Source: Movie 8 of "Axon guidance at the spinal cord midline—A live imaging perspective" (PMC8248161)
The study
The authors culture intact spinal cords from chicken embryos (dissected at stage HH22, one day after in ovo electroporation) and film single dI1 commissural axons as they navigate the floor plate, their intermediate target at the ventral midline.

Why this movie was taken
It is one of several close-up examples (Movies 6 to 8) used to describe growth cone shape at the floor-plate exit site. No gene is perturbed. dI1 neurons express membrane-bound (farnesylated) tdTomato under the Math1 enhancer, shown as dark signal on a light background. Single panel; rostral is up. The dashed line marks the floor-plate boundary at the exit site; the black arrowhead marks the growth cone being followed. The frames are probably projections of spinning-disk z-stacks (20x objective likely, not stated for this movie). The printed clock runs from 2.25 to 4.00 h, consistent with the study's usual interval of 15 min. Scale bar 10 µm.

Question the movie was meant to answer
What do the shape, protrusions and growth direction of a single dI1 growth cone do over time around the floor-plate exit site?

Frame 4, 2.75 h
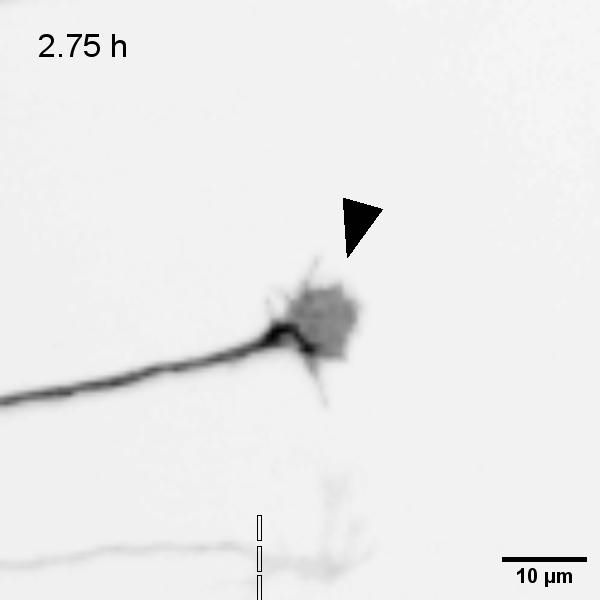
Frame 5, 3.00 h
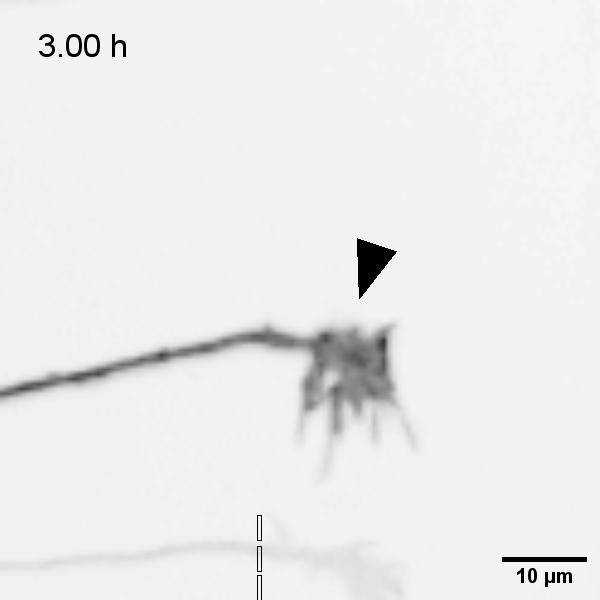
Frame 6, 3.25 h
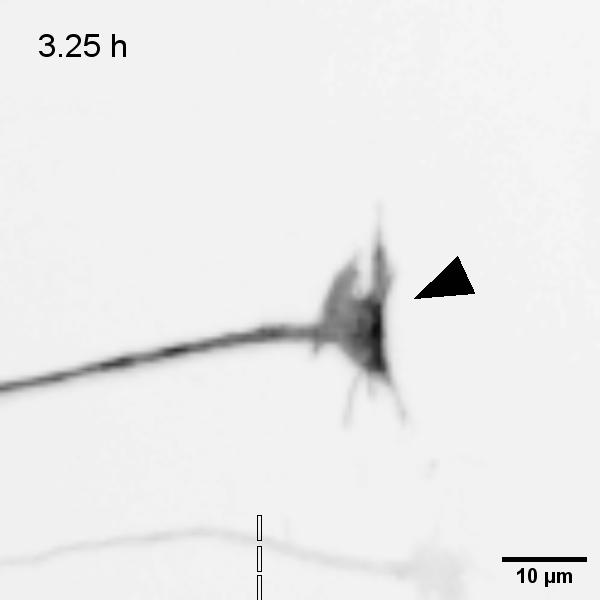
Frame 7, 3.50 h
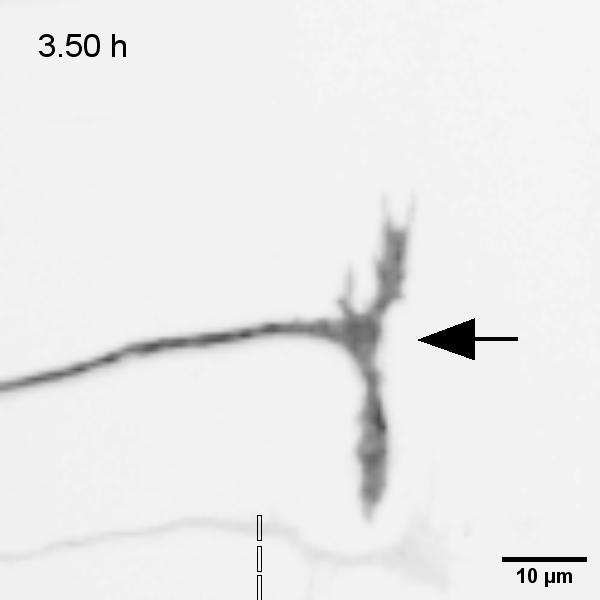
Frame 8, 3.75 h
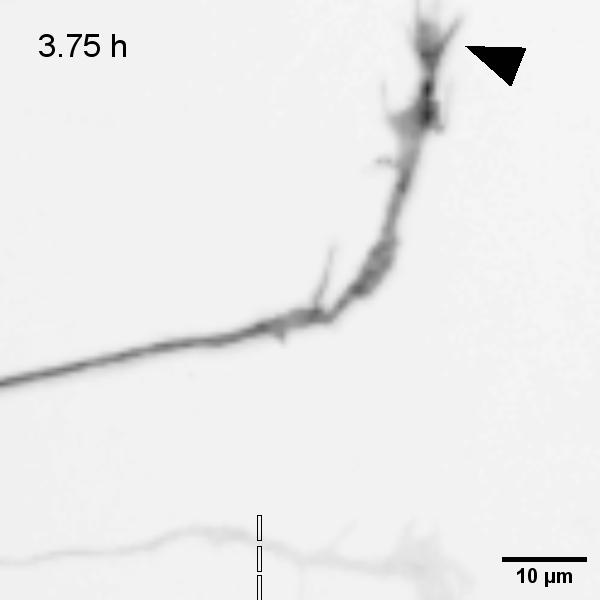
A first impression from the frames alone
The growth cone may choose the longitudinal axis first and the rostral direction second. Seen: outward advance stalls, the outer front lines up along the rostrocaudal axis (3.25 h), two nearly opposite arms then extend along that axis (3.50 h), and only afterwards does the rostral arm alone remain (3.75 h). A graded Wnt/Shh signal acting alone would more simply bias one side of the growth cone gradually. Inference: one cue, perhaps a longitudinal substrate or an outward stop signal, sets the axis, and a separate graded cue sets the direction along it. The authors' arrow at 3.50 h suggests they marked the split itself; the two-step reading is the addition. This is one cell sampled every 15 min.

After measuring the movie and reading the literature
Exiting growth cone splits lengthwise, then turns headward
Just past the midline of the spinal cord, one growing nerve tip stopped moving outward, stretched toward both head and tail, and 15 minutes later kept only the headward arm; the paper already counts this behaviour, and the movies do not show that separate cues set the axis and the direction.

The tests that would separate a choice of axis from a choice of direction, faster imaging and separate perturbation of each, cannot be run on these movies. The nearest available test, Fzd3 knockdown, is mixed: axons turn caudally, as expected if direction is lost while the axis is kept, but some stall without turning and by eye many run obliquely.

What is seen, in one cell, is clear. A commissural growth cone crosses the floor-plate exit and its outward advance falls from 17.5 and 9.1 µm per 15 min to 0.5-0.7 µm (-1.0 to +1.8 across thresholds). At 3.25 h it lies along the body axis. At 3.50 h it carries two opposed arms, each within about 5° of that axis, 13.6 µm rostral and 17.6 µm caudal. At 3.75 h only the rostral arm remains. Both arms join one trunk, with no overlapping labelled axon or repeated frame.

The claim that axis comes first and direction second is only partly supported. The rostral share of the signal does not climb steadily: 0.88, 0.12, 0.60, 0.42, 0.98 from 2.75 to 3.75 h, and the longer arm is the one lost. A two-sided cone precedes rostral-only growth in 2 of 3 measured cells, this one and Movie 7 cell 1 (0.51, then 0.98). Against it, this cone was strongly one-sided before it aligned, and leaned rostrally (0.60-0.66) once aligned. The Movie 6 cone leaned rostrally throughout (0.73 to 0.99). Movie 7 cell 1 already reached slightly farther rostrally (10.6 v 7.4 µm), and by eye Movie 14 cell 1 had a larger rostral lobe early on. A single graded cue acting on a noisy cone, in tissue that favours lengthwise growth, would look the same. The cause is untested.

The source paper already reports the behaviour: all cones extend filopodia both ways before turning, and 16 ± 8% split transiently, citing this movie. It illustrates the 90° reorientation and draws enlargement, longitudinal filopodia, then rostral turn. Separation of longitudinal growth from direction is also published: MDGA2 loss abolishes longitudinal growth, whereas Wnt and Shh set direction, and Shisa2 expression or loss of Wnt secretion randomises turning. Cables1 work, conversely, argues that exit and turning are coupled.

What I did not find in print is narrow: in the one clean split measured, the longer arm lost. Imaging splits every minute, and scoring both arms before withdrawal, would show whether that is more than chance.

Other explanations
1. Two separate cues, one for axis (substrate or stop signal) and one for direction: about 30% as a statement about the system (it can coexist with the best explanation), untested by this movie. For: MDGA2 loss abolishes longitudinal growth, whereas Wnt/Shh set direction; Fzd3 knockdown gives caudal turns. Against: Fzd3-depleted axons can also stall without turning and by eye many run obliquely, so axis and direction are not cleanly separated.
2. One graded cue plus noisy protrusion and competition between arms in tissue that favours lengthwise growth: about 40%. For: side-to-side swings here, steady rostral bias in Movie 6. Nothing here excludes it.
3. Geometric confinement by a lateral barrier or unlabelled longitudinal fibres: about 25%, overlaps with 1. For: straight outer front. Against: the faint neighbour axon appears by eye to grow farther laterally, so no fixed wall at this distance.
4. Artefact (overlapping axon, drift, frame error): under 3%. Both arms join one trunk and no other labelled axon lies there.
These percentages are judgements and do not sum to 100.

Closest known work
PMC8248161 (opened; the source, and the nearest): same split, alignment and order; lacks the two-cue reading.
PMC3113314 (passages opened; nearest for the inference): in chick, MDGA2 loss stalls axons at the exit with no longitudinal growth, contrasted with Wnt/Shh setting direction. Same separation of axial growth from direction, from fixed tissue, without a growth cone sequence. It also cites F-spondin for turning angle.
PMC5779225 (passages opened): Shisa2 expression or loss of floor-plate Wntless randomises turning along the anterior-posterior axis; rodent.
PMC5154073 (passages opened): zebrafish PCP mutants cross the midline with normal commissure length but misdirect anterior-posterior growth; no growth cone splitting in the passages read.
PMC10617602 (passages opened): Cables1 loss gives longer time at the exit, failed and caudal turns in the same live assay; argues that exit and turning are linked.
PMC11423920 (passages opened): Smo block gives stalling or random turning in the same assay.
PMC3507651 (passages opened): sequential cues in zebrafish CoPA axons.
PMC11760026 and related C. elegans papers (abstracts only): polarity of protrusion separated from its regulation; different system.
Left as new: only that in one splitting cone the longer, caudal arm was the one lost.

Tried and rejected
Gradual rostral ramp: rejected for this cell at 15 min sampling (0.88, 0.12, 0.60, 0.42, 0.98; robust to threshold). The same measure finds steady rostral bias in Movie 6, so it can detect one.
Strict axis-first rule: contradicted by Movie 6 and by early one-sided bias in this cell.
Fixed lateral wall: not supported by the neighbour axon, by eye.
Fzd3 knockdown as a test of axis without direction: mixed, by eye; crowding prevented a reliable count.
Counting splits in Movie 9: not reliable because of crowding.
Could not be run: faster imaging, adhesion perturbation, separate scoring of axis and bias over many exits.

